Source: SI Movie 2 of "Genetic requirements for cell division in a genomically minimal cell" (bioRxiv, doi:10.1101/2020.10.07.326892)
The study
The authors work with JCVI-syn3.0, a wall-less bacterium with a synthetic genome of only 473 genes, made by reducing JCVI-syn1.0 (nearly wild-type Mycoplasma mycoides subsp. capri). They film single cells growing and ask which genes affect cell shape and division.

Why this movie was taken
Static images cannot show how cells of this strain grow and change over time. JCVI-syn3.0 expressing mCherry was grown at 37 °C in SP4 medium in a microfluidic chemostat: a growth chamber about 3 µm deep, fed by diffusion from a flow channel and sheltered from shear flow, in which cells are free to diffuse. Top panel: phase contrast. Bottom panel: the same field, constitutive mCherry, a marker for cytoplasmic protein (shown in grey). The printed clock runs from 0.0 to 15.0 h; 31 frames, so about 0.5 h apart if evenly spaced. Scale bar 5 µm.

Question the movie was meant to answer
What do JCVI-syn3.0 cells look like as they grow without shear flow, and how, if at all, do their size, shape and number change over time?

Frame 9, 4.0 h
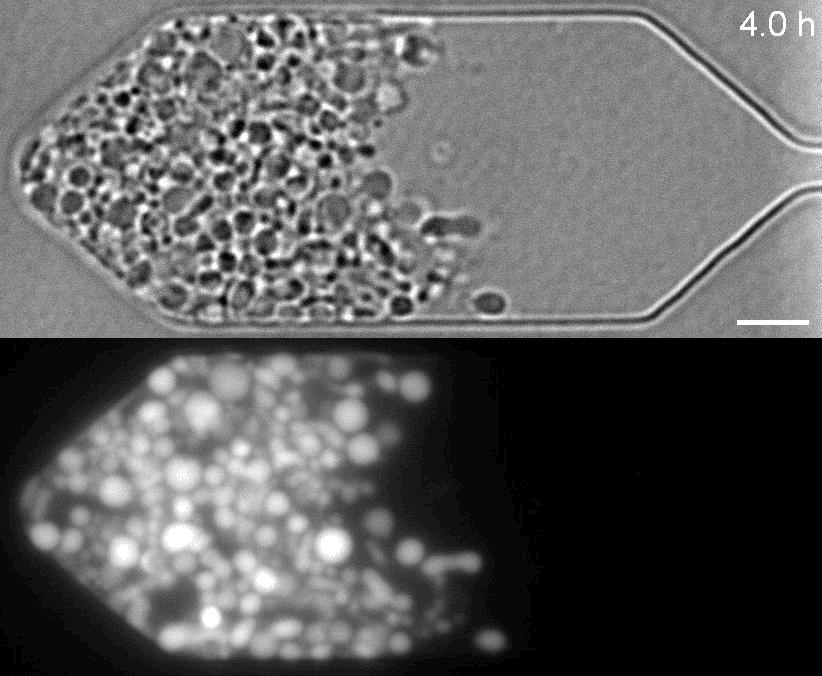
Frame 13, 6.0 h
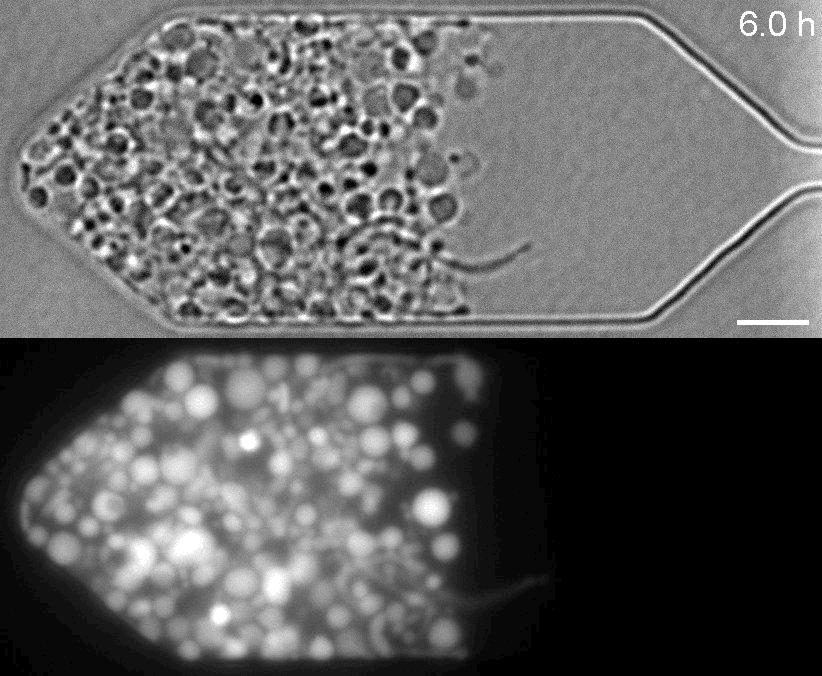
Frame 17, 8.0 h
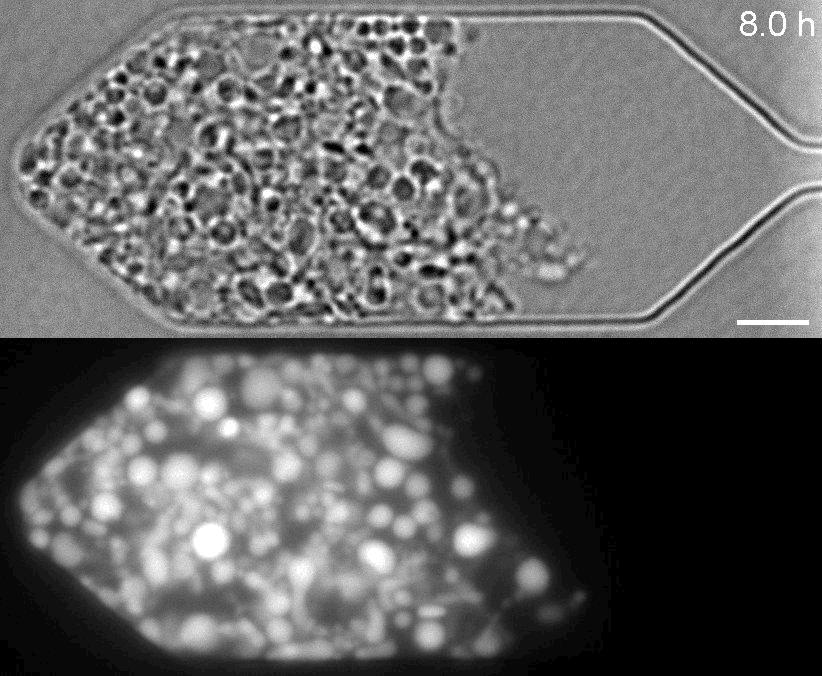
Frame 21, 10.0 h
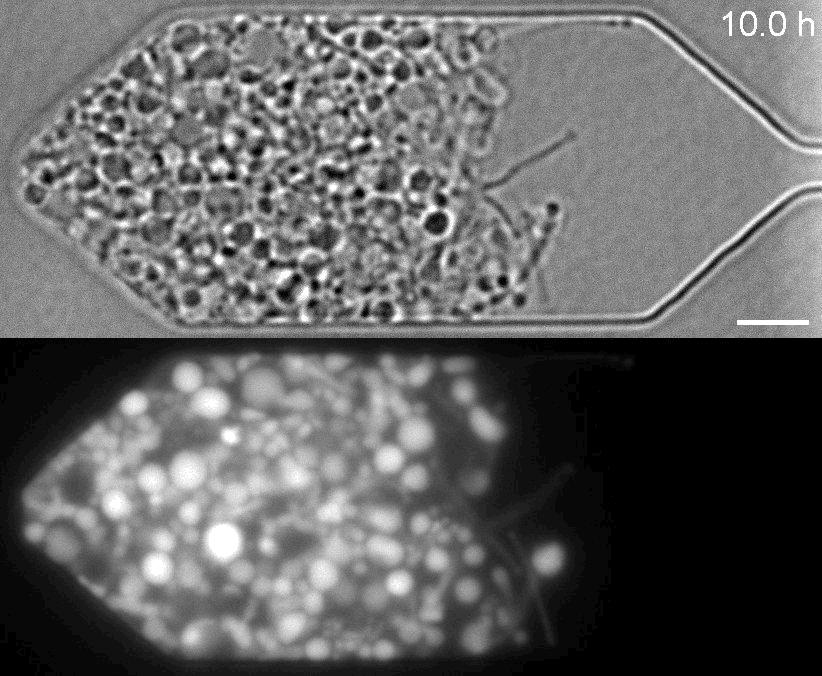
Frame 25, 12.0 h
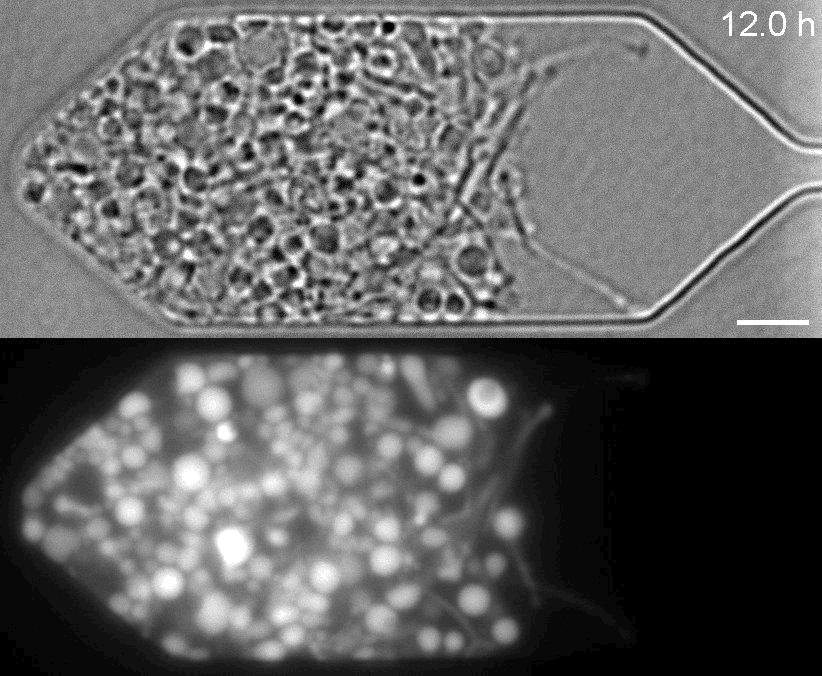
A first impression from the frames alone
One front cell may cycle repeatedly: sphere, rod, two bodies, then one sphere with an internal dim patch. The notes treat the bright front sphere (3.0-8.0 h), the curved rod (9.0 h), the sphere that replaced it (9.5 h) and the one-body/two-body mass (10.5-15.0 h) as mostly separate events. Read in order, they could be one lineage. The bright sphere develops a point at 8.0 h. A spindle with a small tip bulb is there at 8.5 h, a curved rod at 9.0 h and a sphere at 9.5 h. Two smaller bodies follow at 10.0-10.5 h, one sphere with a dim patch at 11.0-12.0 h, and a bent rod at 12.5 h. Two ovals appear at 13.0 h, one patched sphere at 13.5-14.0 h, and two bodies at 14.5-15.0 h. The dim patch appears after both apparent two-to-one steps. Inference: without completed scission, a wall-less cell may repeatedly constrict and re-merge, with surplus membrane stored as an internal vacuole. Alternatives are true division followed by fusion, or exchange of neighbours between frames. Identity across 8.0-8.5 h and 9.5-10.5 h is the weak point.

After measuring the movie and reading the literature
One minimal cell stretches, then rounds up again
In a wall-less bacterium with a stripped-down genome, one large cell that could be followed stretched from ball to rod and rounded up again within about three hours; a second, at the front, may do so repeatedly with a dim pocket inside when round, but half-hourly images cannot prove it is always the same cell.

The claim needs three tests this movie cannot supply: continuity between paired bodies, a membrane label for the patch, and frames close enough in time to keep identity. The two tests that could be run, mCherry conservation and membrane budget, do not settle it, and parts went against it.

JCVI-syn3.0 has no wall, so shape should follow the balance of membrane area and volume. The first reader proposed that one front cell cycles from sphere to rod to two bodies and back, with an internal dim patch when round.

The shapes are real. From 9.0 h the upper front holds in turn a rod, one body, two bodies, a patched sphere, a bent rod, two ovals, a patched sphere and two unequal bodies. The round body has nearly the same area, 5.2-6.2 um2, in all six one-body frames. The patch is clear in four of the six; the other two fall within the upper range of other round bodies, and one overlaps the score of the two ovals.

A single lineage is not established. The early bright sphere does not belong: mCherry rises 2.2-fold within an hour. Later totals drop at 10.0 h and peak at 12.5 h; a control sphere varies by 15% and a rod's reading depends on its depth, so these jumps neither prove nor exclude exchange. Paired bodies look like touching spheres, but a thin neck would look alike.

If the patch were stored surface membrane, the surplus at each rounding should match it. It does so roughly in one of four transitions, 13.0-13.5 h, where the predicted vesicle is 1.3 um and the patch about 0.9 um at half depth. That step equally suits fusion of two cells.

The better evidence for reversibility is one neighbour behind the front. Followed continuously, it goes from aspect ratio 1.1 to 2.6 and back to 1.0 between 7.0 and 10.0 h. It is a single cell, picked by eye, and shows no obvious patch when round, which counts against a necessary link. Movie 3 bodies hold their outline for 30 s. One RGD6 cell in Movie 5 fills with a hole and then looks lobed; the normal strains were not analysed.

Fig 3B prints hourly frames of this chamber, and the text mentions dynamic transitions, excess membrane and no scission, without reversal or the patch. Protoplasts with surplus membrane show the same repertoire, reversibly when the medium is changed. What remains new is small: reversal in one minimal cell under constant medium supply. Repeated cycling is possible but unproven; minute-scale imaging with a membrane dye would decide.

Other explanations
1. Neighbour exchange at the loose front (0.4 for the series). For: bodies come and go within 30 min; mCherry jumps at three steps. Against: same size and similar patched look recur at nearly the same place.
2. True separation, then fusion of two cells (0.2). For: two similar ovals, then a sphere of similar volume (11.3 to 12.4 um3) and mCherry (221 to 176). Against: fusion not seen; the valley cannot show that the ovals were separate.
3. Patch is an overlay, an indentation or a dim vesicle above the cell (0.4 for the patch alone). For: mCherry-free vesicles are common (Fig S2), and ring or patched bodies occur elsewhere (f7, f8, f12, f26). Against: it recurs, with an inner ring in phase.
4. Fast fluctuation sampled at random. Against: 30 s stability in Movie 3 and gradual elongation of the neighbour over four frames. Minutes-scale change at the front is not excluded.
5. Focus, saturation or display: affects intensities (control CV 15%), but does not make a 7 um rod from a 2.9 um sphere.

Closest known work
Nearest opened: PMC10963365, Gram-positive protoplasts: ovoid, dumbbell, filament and hollow internal-vesicle forms explained by surplus membrane, with reversal on changing the medium. Left as new: reversal in a single syn3.0 cell under constant medium supply (1 tracked cell); repeated cycling remains unproven.
PMC5123018 (opened), Listeria L-forms: excess membrane gives inward and outward vesicles without FtsZ; no re-merging in the passages read.
PMC9430406 (opened): L-forms can fuse and stay viable; fusion was induced.
Openings only, not read: PMC6096984 (retractable buds on giant vesicles), PMC9224789 (vesicle budding review), PMC3368840 (Listeria internal vesicles).
Searches for syn3.0 morphology did not even return the published source paper, so "not found" is weak.

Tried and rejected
Linking the 3.0-8.0 h sphere to the rod: rejected on a 2.2-fold mCherry rise in 1 h and the jump in position. Patch as an all-or-none mark of the round state: not upheld, only 4 of 6 clear and f29 overlaps f27. Membrane budget as general support: fits roughly in 1 of 4 transitions. First integration merged paired bodies; pair totals discarded. Automatic hole finder failed on visible patches; its count was discarded. Valley test uninformative. Strict mCherry conservation not testable at this precision.

